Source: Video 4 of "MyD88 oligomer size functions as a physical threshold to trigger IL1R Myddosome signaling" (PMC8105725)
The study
The authors film live mouse EL4 lymphoma T cells landing on a glass-supported lipid bilayer that carries freely diffusing IL1β, which stimulates the IL1 receptor. They follow the signaling adaptor MyD88 and the IRAK family kinases, tagged with fluorescent proteins at their own gene loci by CRISPR/Cas9.

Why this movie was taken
It follows MyD88 and IRAK1 together in a stimulated, gene-edited but otherwise unmutated EL4 cell expressing MyD88-GFP and IRAK1-mScarlet. Imaging is by TIRF microscopy, which shows signal close to the cell-bilayer contact. Left panel: MyD88-GFP in grey. Middle panel: IRAK1-mScarlet in grey. Right panel: merge, MyD88 green and IRAK1 magenta. The IL1β is not shown. The printed clock runs from 0 to 946 s; the methods give a 1 s frame interval for this type of experiment, but the file's exact sampling is unsure. Scale bar 5 µm.

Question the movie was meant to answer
How are MyD88 and IRAK1 distributed at the cell surface over time, and how, if at all, do the two signals relate in place and timing?

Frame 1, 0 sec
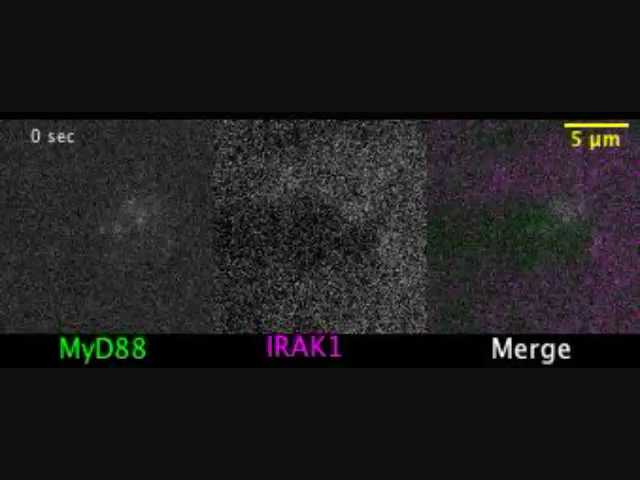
The T cell is just beginning to touch a bilayer carrying IL1β, and signaling assembly has barely started, if at all. In this pathway, known from other work, IL1β bound to IL1R1 recruits the co-receptor IL1RAP, bringing their cytoplasmic TIR domains together. MyD88 docks there through its own TIR domain, and its death domains stack into a helical oligomer that recruits IRAK4 and then IRAK1 by death-domain contacts. This Myddosome brings the kinases close enough to activate and leads, via TRAF6, to NF-κB. Because both proteins are tagged at their own loci, they should be near native abundance, and the movie can test whether IRAK1 joins MyD88 assemblies, which ones, and after what delay.

At present MyD88 forms only a weak, diffuse patch a few micrometres across with a few dim puncta, probably the first footprint of membrane entering the TIRF field; the puncta could be small, early MyD88 assemblies or simply spots of closer contact. IRAK1 shows no distinct puncta, so most of it is probably still cytosolic and out of reach. The broad dark zone in its channel, which makes the merge look MyD88-rich, extends well beyond the MyD88 patch and is probably uneven background rather than IRAK1 exclusion.

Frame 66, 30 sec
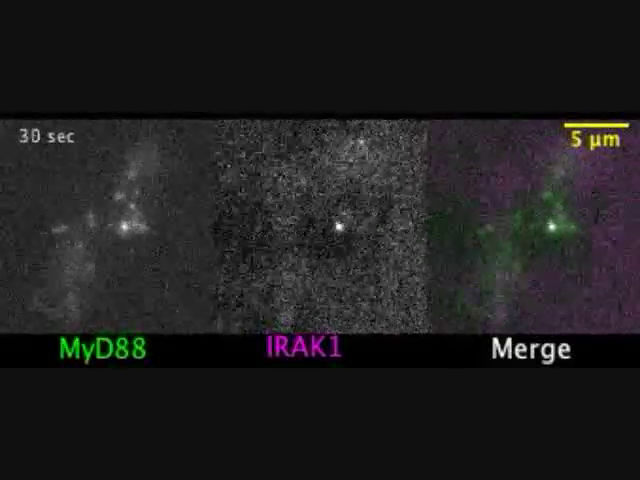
The cell has built what is probably its first Myddosome containing IRAK1, and MyD88 got there first. MyD88 gathered into a distinct punctum by about 15 s with no matching IRAK1 signal. IRAK1 was barely detectable there at 21 s and formed a bright, compact spot on it by 26 s, which persists at 30 s. That lag of roughly 5–10 s fits a MyD88 oligomer that must reach a certain size or arrangement before IRAK4, unseen here, and then IRAK1 can stack on, although slow accumulation to a detectable level would look similar.

Several dimmer MyD88 puncta nearby have no clear IRAK1, so recruitment is selective: they may be too small or too young, or may dissolve. Because MyD88 was already bright before IRAK1 appeared, bleed-through is an unlikely cause. Meanwhile, diffuse MyD88 haze extends to either side of the first contact, probably as more membrane settles onto the bilayer and exposes new receptors to IL1β.

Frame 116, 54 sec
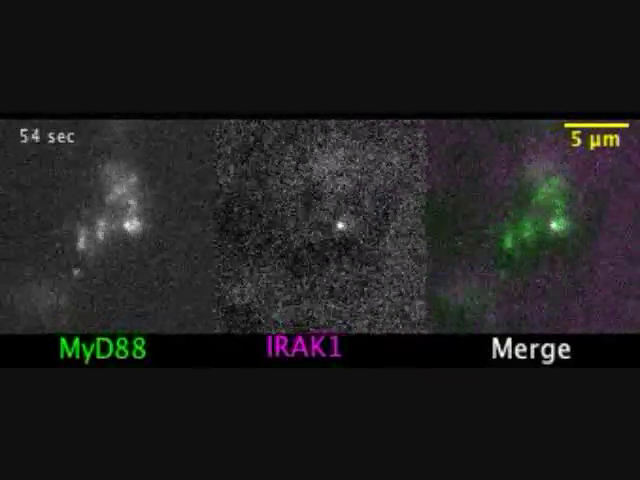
The cell is forming more MyD88 assemblies, but IRAK1 still occupies only one site, so MyD88 clustering alone does not guarantee kinase recruitment. The first IRAK1 spot has now lasted about 30 s and hardly moved, consistent with a stable Myddosome rather than a brief encounter. Its IRAK1 is steady until about 45 s and then falls by roughly half by 54 s, which could be subunit loss, bleaching or focus.

MyD88 meanwhile built up right beside it, first as an elongated pair and then as a compact cluster, with IRAK1 toward one side. Another punctum, bright at 41–45 s with no detectable IRAK1, had broken into a dimmer, diffuse group by 54 s. Such assemblies probably stay small or fall apart before IRAK4 and IRAK1 can lock in. Since MyD88 brightness does not predict IRAK1 well here, age or molecular arrangement may matter as well as size.

The haze narrowed into a punctate band whose outer arm shortened and shifted, probably as the membrane contact reshaped, which could also make some puncta fade.

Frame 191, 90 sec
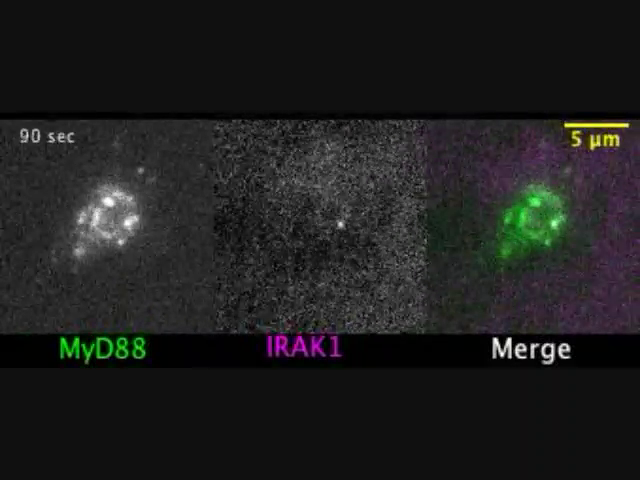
The T cell is consolidating its contact and adding MyD88 assemblies faster than it recruits IRAK1. The loose band of MyD88 filled in to a compact patch about 5 µm across, with bright puncta mostly in a ring around a dimmer interior by 90 s. More receptors are probably meeting IL1β as membrane settles. An outlying MyD88 punctum shifts inward by almost 2 µm within about 5 s (71–76 s) and then creeps further. A first step of roughly 0.4 µm/s is fast for actin retrograde flow, so a retracting protrusion probably pulled it in, unless a different punctum took its place.

IRAK1 still marks only the original site, now for over a minute and almost without moving. It faded nearly into the noise at 77 s and was clear again by 82–90 s, so bleaching alone cannot explain its dimming; membrane height or IRAK1 exchange on a lasting MyD88 scaffold are likelier. At least one other MyD88 punctum is now about as bright but lacks detectable IRAK1, strengthening the case that MyD88 amount alone does not decide recruitment, though that punctum may simply be too young.

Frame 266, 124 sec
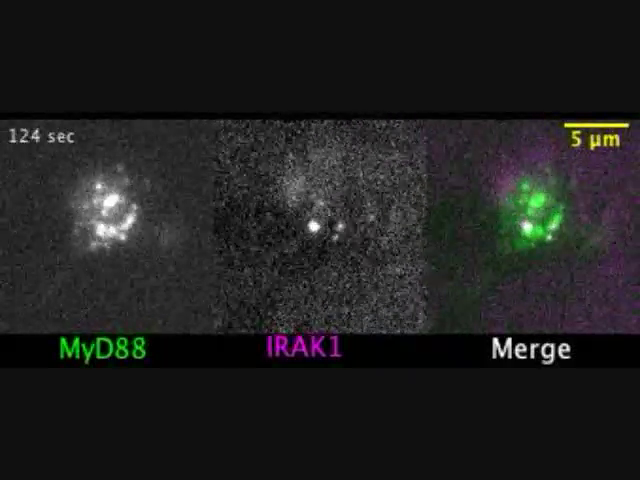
The cell has now recruited IRAK1 to a second major MyD88 site, and more strongly than to the first. The new IRAK1 spot, barely present at 107 s, reaches full brightness within about 4 s, by 112 s, about 2 µm from the original, and holds until 124 s. It carries more IRAK1, either in a larger assembly or in several Myddosomes too close to resolve. MyD88 was already dense in that area, so the movie does not clearly show how long it preceded IRAK1 there.

The first site still carries weak IRAK1, so the new spot did not simply migrate from it. Its signal split into two flickering spots from about 103 s, suggesting an added neighbouring complex or a separated cluster.

MyD88 meanwhile coarsened from many fine puncta into fewer, brighter clusters as the outer haze withdrew, probably through growth and merging during inward flow. The largest cluster took up a clear IRAK1 spot at 103 s and lost it within about 5 s, and has at most faint IRAK1 at 124 s. IRAK1 had therefore reached this scaffold but did not stay, so what it lacks is stable retention rather than access to the kinase.

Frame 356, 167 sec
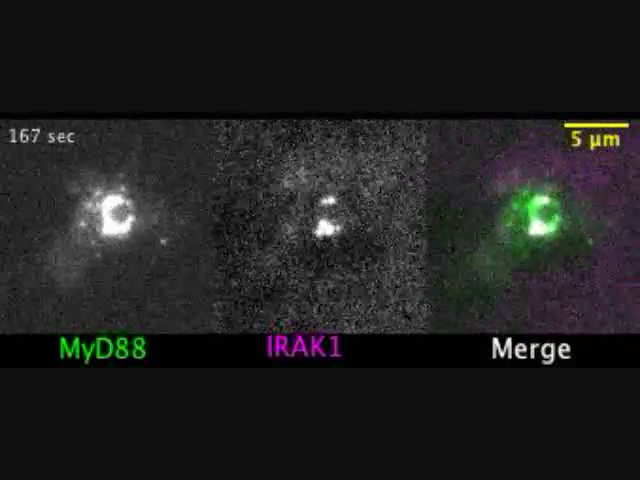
The cell is gathering its MyD88 assemblies into one continuous structure and loading IRAK1 onto more of it. Separate clusters converged and joined into a thick C-shaped ring about 2.5 µm across by 146–167 s, probably by inward actin-driven flow plus continued MyD88 addition; individual Myddosomes within it are too close to resolve. Its darker centre could be membrane lifted from the bilayer or an area that excludes receptors.

The large MyD88 cluster that had at most faint IRAK1 at 124 s gained a distinct spot by about 139 s. This favours delayed maturation over permanent failure to recruit. The bright second IRAK1 site dimmed by 139 s, then IRAK1 strengthened across several spots from 152 s as the lower ones drew together. By 167 s it forms two groups at opposite ends of the C, leaving the MyD88-rich stretch between them poor in IRAK1.

Small peripheral MyD88 puncta still lack detectable IRAK1. Faint MyD88 haze now extends outward on one side, probably a new protrusion.

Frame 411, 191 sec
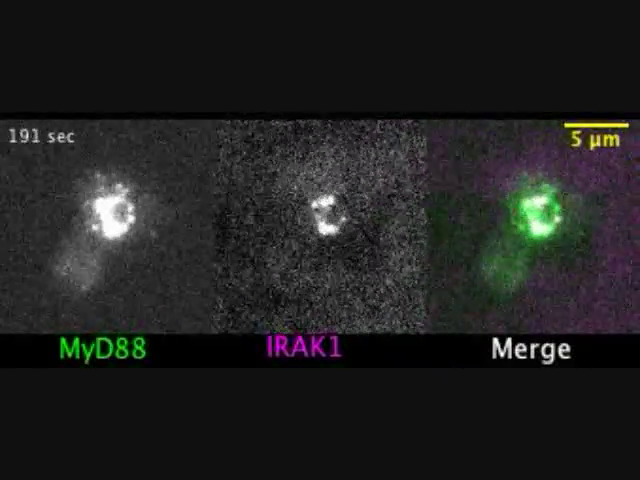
The cell is loading IRAK1 around more of its central MyD88 structure, which now nearly closes from a C into a ring with a dim centre. A distinct IRAK1 spot is clear by 183 s on the thinner side that closed the gap. The group at one end of the C spreads into two spots by 187 s, and by 191 s IRAK1 outlines much of the ring, reaching into the thick MyD88 stretch that was poor in it. New recruitment to maturing assemblies would explain this, although existing complexes sliding along the ring could contribute. IRAK1 remains patchier than MyD88, so neighbouring assemblies probably differ in maturity or composition.

The outward haze has become a rounded lobe several micrometres long, supporting a new protrusion settling onto the bilayer. Its MyD88 is mostly diffuse, with a punctum near the tip at 187 s, and it has no distinct IRAK1 spots. Stable IRAK1 recruitment therefore still occurs only at the older, MyD88-dense contact.

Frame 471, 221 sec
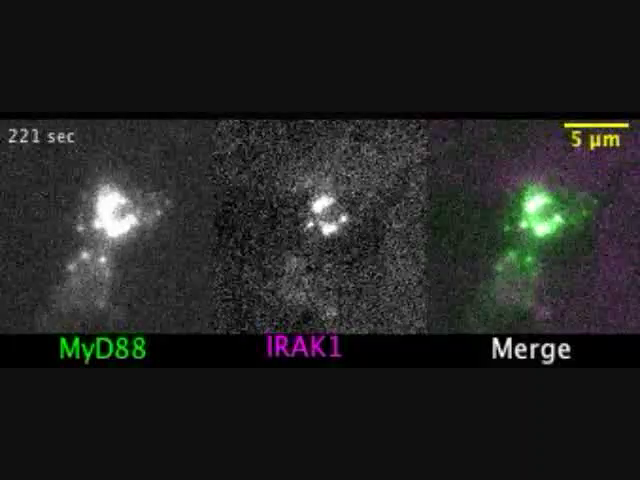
The cell is extending new contacts while keeping its IRAK1-loaded Myddosomes in place. The lobe lengthens, and MyD88 puncta appear within it. One seems to travel from its outer part toward the central cluster between 206 and 221 s, covering about 1.3 µm. That speed, roughly 0.1 µm/s, fits actin retrograde flow, probably how assemblies born at the edge reach the centre. A second, smaller protrusion forms on the far side from about 202 s, with several fine MyD88 puncta.

None of these young puncta has clear matching IRAK1. The lobe's faint, diffuse IRAK1 is probably cytosolic kinase brought into TIRF range, so IRAK1 being nearby seems insufficient without a mature scaffold.

In the centre, the MyD88 ring has reopened toward a C, while IRAK1 resolves into separate spots. A small one distinct by 215–221 s lies at the cluster's edge, beside satellite MyD88 puncta, suggesting that recruitment is starting as small assemblies join or mature there.

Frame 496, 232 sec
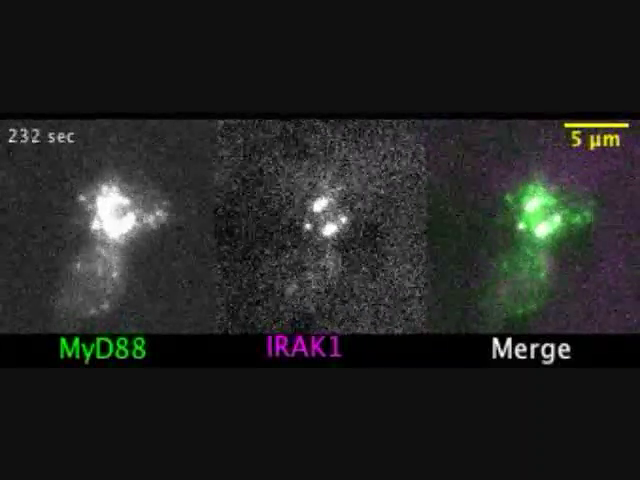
The cell is holding its IRAK1 in a few stable Myddosome sites while MyD88 assemblies around them turn over within seconds. IRAK1 stays in the same two large groups and two smaller flanking spots, moving only a fraction of a micrometre. The small spot that recently appeared at the cluster edge dims at 224 s but is clear again by 228–232 s on a MyD88-rich point, supporting lasting recruitment there.

The protrusions behave differently. The bright MyD88 puncta at the base of the long lobe are no longer distinct by 232 s, having dissolved, lifted out of TIRF range or been carried into the cluster; fainter ones now dot its margin and tip. The opposite protrusion gathers MyD88 puncta into a short row beside the cluster, possibly by inward flow. None has clear IRAK1, so most are probably too young or unstable to recruit it.

The MyD88 ring nearly closed at 224 s, then opened again, so the earlier C-to-ring changes may partly reflect fluctuation on its thin side rather than steady remodelling.

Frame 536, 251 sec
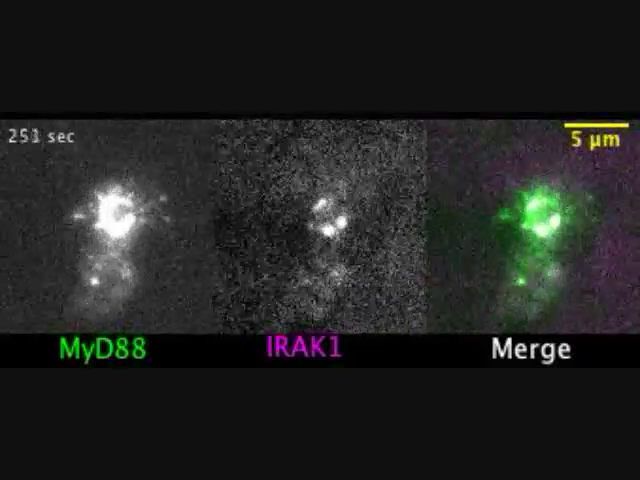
The cell is strengthening IRAK1 at one side of its central MyD88 structure while a nearby site weakens, so these platforms are stable in place but not in IRAK1 content. The small IRAK1 spot on the C's right-hand end brightens from about 241 s and by 251 s rivals the lower group. This could be new recruitment, or one complex joining another too close to resolve.

The opposite flanking spot, strong until about 249 s, drops to a faint trace by 251 s, after carrying IRAK1 for about 35 s. The MyD88 point beneath it stays visible, crowded against the ring, so this site is probably losing kinase before scaffold, although one complex bleaching would look the same.

In the long lobe, a MyD88 punctum has held nearly still since about 235 s and is bright at 251 s, yet has no clear IRAK1. It is probably still immature, and evidently not every lobe assembly is swept inward at once. A tip punctum bright at 238 s was gone within seconds, and the opposite protrusion's row has faded. The faint IRAK1 patch elsewhere in the lobe is too diffuse to call recruitment.

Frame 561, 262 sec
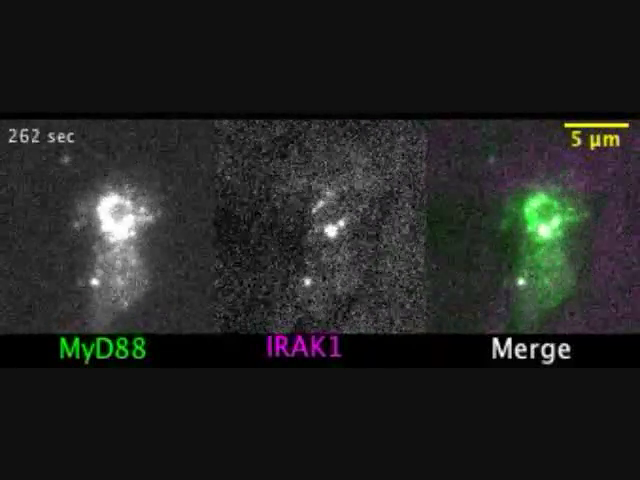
The cell has built a new IRAK1-containing Myddosome away from its central cluster, from the nearly stationary MyD88 punctum in the long lobe. IRAK1 appears there as a compact spot at 253 s, nearly full strength within about 3 s, and stays through 262 s. MyD88 had held the site for about 17 s beforehand, somewhat longer than at the first site, and had stopped brightening several seconds before IRAK1 came. This isolated assembly therefore gives cleaner support for MyD88 first, IRAK1 second, and suggests that a step after MyD88 growth, perhaps IRAK4 loading or activation, sets the timing. In similar cells, IRAK4 autophosphorylation is needed before IRAK1 can be stably incorporated (PMC13687090). It also shows that IRAK1 recruitment needs neither the old, dense contact nor transport into it, contrary to the earlier pattern.

The punctum stays put as the lobe's haze shifts away, leaving it at the margin, probably anchored through IL1β-bound receptors. Other lobe puncta, clearest at 256–260 s, blur into haze by 262 s without clear IRAK1, so persistence may separate productive assemblies from failures.

In the centre, MyD88 closes into a ring again, while IRAK1 holds in the lower group but weakens at the right-hand spot and upper group, which nearly vanishes at 260 s before partly returning. Membrane height or kinase exchange could explain this.

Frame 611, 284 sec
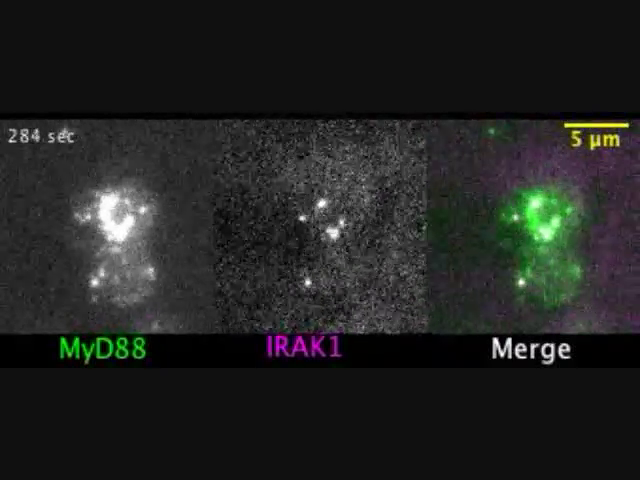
The cell has started another IRAK1-containing Myddosome outside its central ring, so productive assembly is spreading to separate sites. A compact IRAK1 spot, absent at 281 s, appears by 284 s on a small MyD88 punctum about 2 µm from the ring centre. MyD88 puncta dotted that area beforehand, which again fits MyD88 first, but they are too crowded to time the lag for this one. With a single sighting, it is not yet clear that this recruitment will last.

The lobe's Myddosome has now kept IRAK1 for about 30 s almost without moving. Its dip at 266–269 s and recovery point to membrane height changes or kinase exchange rather than disassembly. As the lobe shortens and rounds up, several MyD88 puncta flare there between 273 and 281 s, but most fade without clear IRAK1, supporting persistence as a mark of productive assemblies.

In the centre, the upper IRAK1 group recovers as one compact spot, so its earlier fading was not loss of the site. The MyD88 ring opens again.

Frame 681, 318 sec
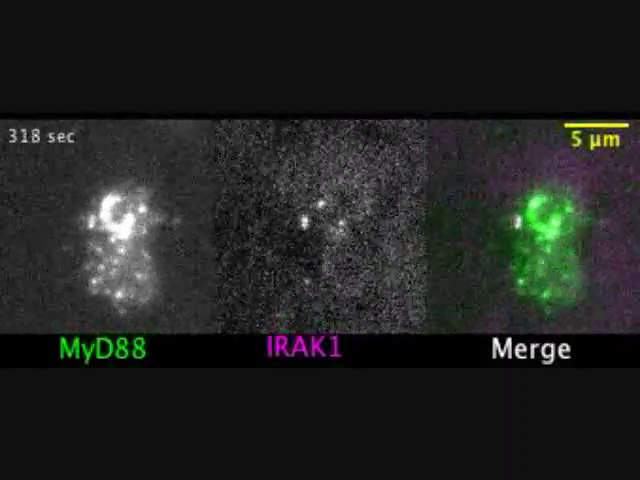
The cell has kept the new Myddosome beside its central ring and added IRAK1 to it, so the recruitment first seen at 284 s was lasting. The spot is bright from about 292 s, shifts only a fraction of a micrometre over 34 s, and becomes elongated from about 310 s, probably because a second complex has formed or arrived beside it. It now carries more IRAK1 signal than any site on the much MyD88-richer ring, so kinase content clearly does not scale with MyD88 amount.

The lobe's Myddosome does the reverse: its IRAK1 falls by about half between 284 and 292 s while its MyD88 stays at full brightness until about 301 s, then partly returns at 307 s and is barely detectable by 318 s on a dimmer MyD88 punctum. IRAK1 therefore drops on a surviving scaffold, and because MyD88 does not dim with it at first, membrane lifting is an unlikely cause. The partial return makes bleaching alone an incomplete one. The lobe meanwhile fills with many small MyD88 puncta, none with clear IRAK1, so initiation is frequent but maturation rare.

On the ring, the lower IRAK1 group weakens to a faint patch, while the upper and right-hand spots persist.

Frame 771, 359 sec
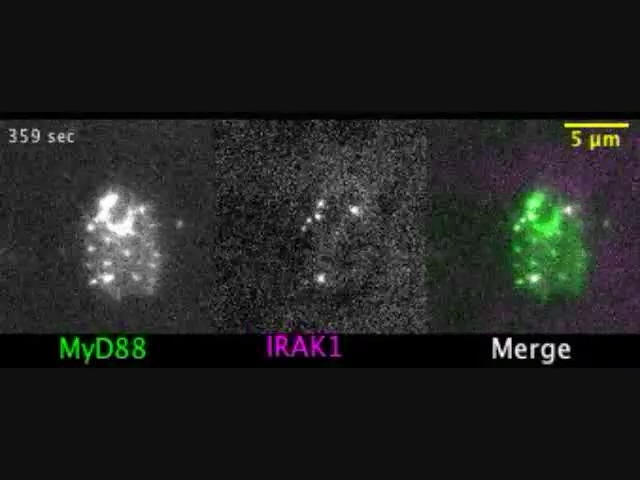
The cell is now building IRAK1-containing Myddosomes across several peripheral sites while its central ring loses IRAK1. A MyD88 punctum just outside the ring has sat in place at nearly constant brightness since about 270 s without IRAK1; it gains a spot at about 347 s, clear by 353 s and brighter by 359 s. If it is the same assembly, maturation took over a minute, far beyond the lags seen so far, and MyD88 was not growing when IRAK1 arrived. The elongated satellite resolves into two spots by 320–325 s, and a third stands between them and the ring's upper spot by 353 s. This line could reflect transport toward the ring or new assembly.

The lobe's first Myddosome was bright in IRAK1 again at 325 s, so reading its dimming at 318 s as loss was premature. Its IRAK1 is gone by 346 s, though MyD88 stays there. A neighbour more than 1 µm away, visible from about 335 s, strengthens and shifts slightly inward on bright MyD88; both were visible together, arguing against simple movement from one site to the other.

The ring's lower and right-hand IRAK1 is no longer distinct despite abundant MyD88, consistent with kinase turnover, though membrane lifting or bleaching could contribute.

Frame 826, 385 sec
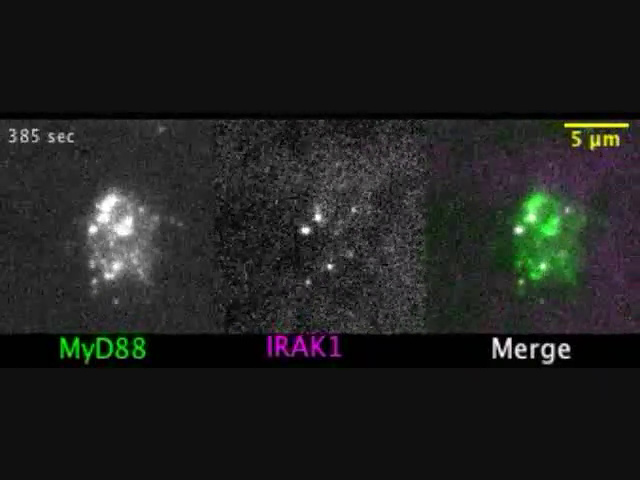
The cell is now both moving an IRAK1-loaded Myddosome and reloading a stationary one. The lobe's second Myddosome travels about 1.2 µm toward the central ring over 26 s, with MyD88 and IRAK1 together, as the lobe shortens. At roughly 0.04–0.05 µm/s, this fits slow actin flow or retraction carrying an intact complex, so not all IRAK1-positive sites stay anchored.

Beside the ring, the outermost satellite fades to near noise at 374–378 s, then brightens in place to become the strongest IRAK1 site at 385 s, supporting renewed recruitment, although membrane height could contribute. It and the inner satellite barely shift, weakening the earlier idea that the line was moving toward the ring; the spot between them is no longer resolved. The ring's upper IRAK1 spot is lost by 374 s despite abundant MyD88.

The site right of the ring flickers, with strong IRAK1 over relatively weak MyD88 at 374–378 s, before fading. A faint new IRAK1 spot on a MyD88 punctum at the lobe margin needs confirmation.

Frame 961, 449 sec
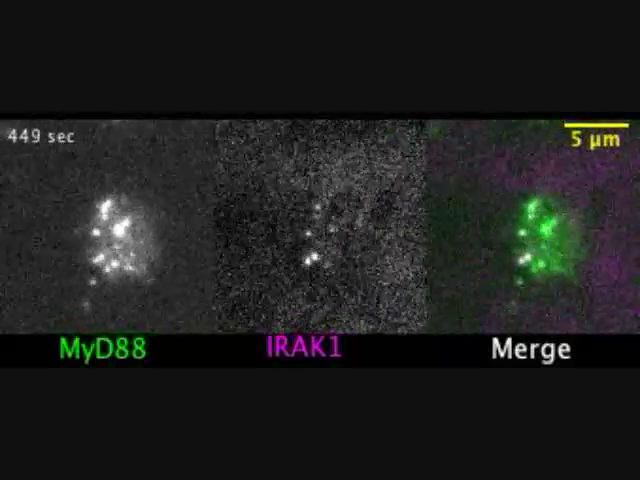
The cell is adding IRAK1 at new peripheral sites and also returning it to dense MyD88 in its centre, while older sites empty. In the former lobe, a MyD88 punctum brightens in place from about 400 s and gains IRAK1 at about 411 s, strong by 417 s, a lag of about 10 s. A close neighbour gains IRAK1 from about 426 s. Both sit on MyD88 and draw together to about 0.6 µm apart, and at 449 s they are the strongest IRAK1 sites. Another punctum nearby carries IRAK1 only from about 409 to 416 s, and the faint lobe-margin spot seen at 385 s was gone by about 396 s with its MyD88 still bright, so some recruitment is brief.

The upper MyD88 cluster left from the ring, which had lost its IRAK1, regains a strong spot by about 396–400 s, next to the innermost satellite. It is clear until about 440 s and weak by 449 s, while MyD88 there keeps brightening. A new spot also appears on the largest central cluster from about 437 s. Old, dense scaffolds can therefore reload.

The outermost satellite weakens after about 415 s, and the lobe Myddosome that had been moving inward stalls and loses its signal by 428 s. MyD88 stays bright at the satellite, suggesting kinase leaves before the scaffold. The lobe has merged into a rounder, shrinking contact, and the MyD88 ring has broken into separate dense clusters.

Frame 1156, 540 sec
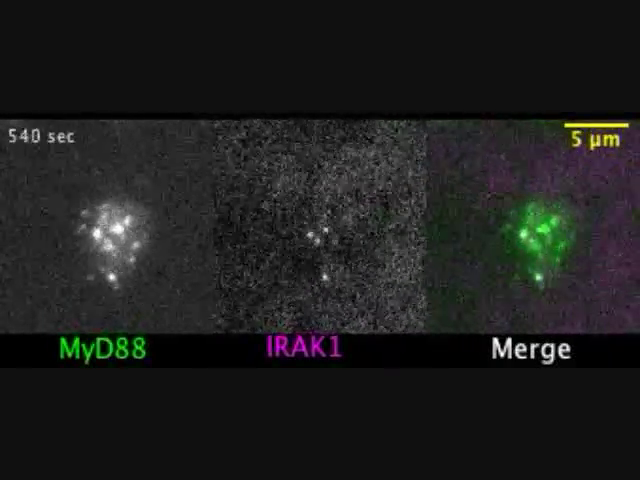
The cell is keeping strong IRAK1 on its central MyD88 cluster, carrying other IRAK1-loaded Myddosomes inward and starting a new one at its contact margin. The central spot strengthens to become one of the two brightest sites from about 455 to 490 s, fades by about 515 s, and reappears by 540 s. The MyD88 beneath it stays bright throughout, so this dense scaffold loads, loses and reloads kinase, although membrane height could contribute.

The two neighbouring IRAK1 spots converged and from about 460 s read as one bright, compact spot, probably lying too close to resolve. That spot drifts about 1.5 µm toward the dense clusters by 540 s. At about 0.02 µm/s, with MyD88 underneath, this fits slow actin flow or contact shrinkage moving intact complexes. A second spot beside it, faint from about 497 s, appears some 0.8 µm away, so it is more likely a new site than one of the original two; it moves along with the first and outshines it by 525 s.

At the contact margin, a MyD88 punctum bright from about 521 s without distinct IRAK1 gains a compact spot by about 537 s, again MyD88 first, here by about 15 s.

Two older IRAK1 spots, on the outer satellite and the upper cluster, fade by 464 s while MyD88 remains, supporting kinase loss before scaffold loss. Most other MyD88 puncta still lack detectable IRAK1.

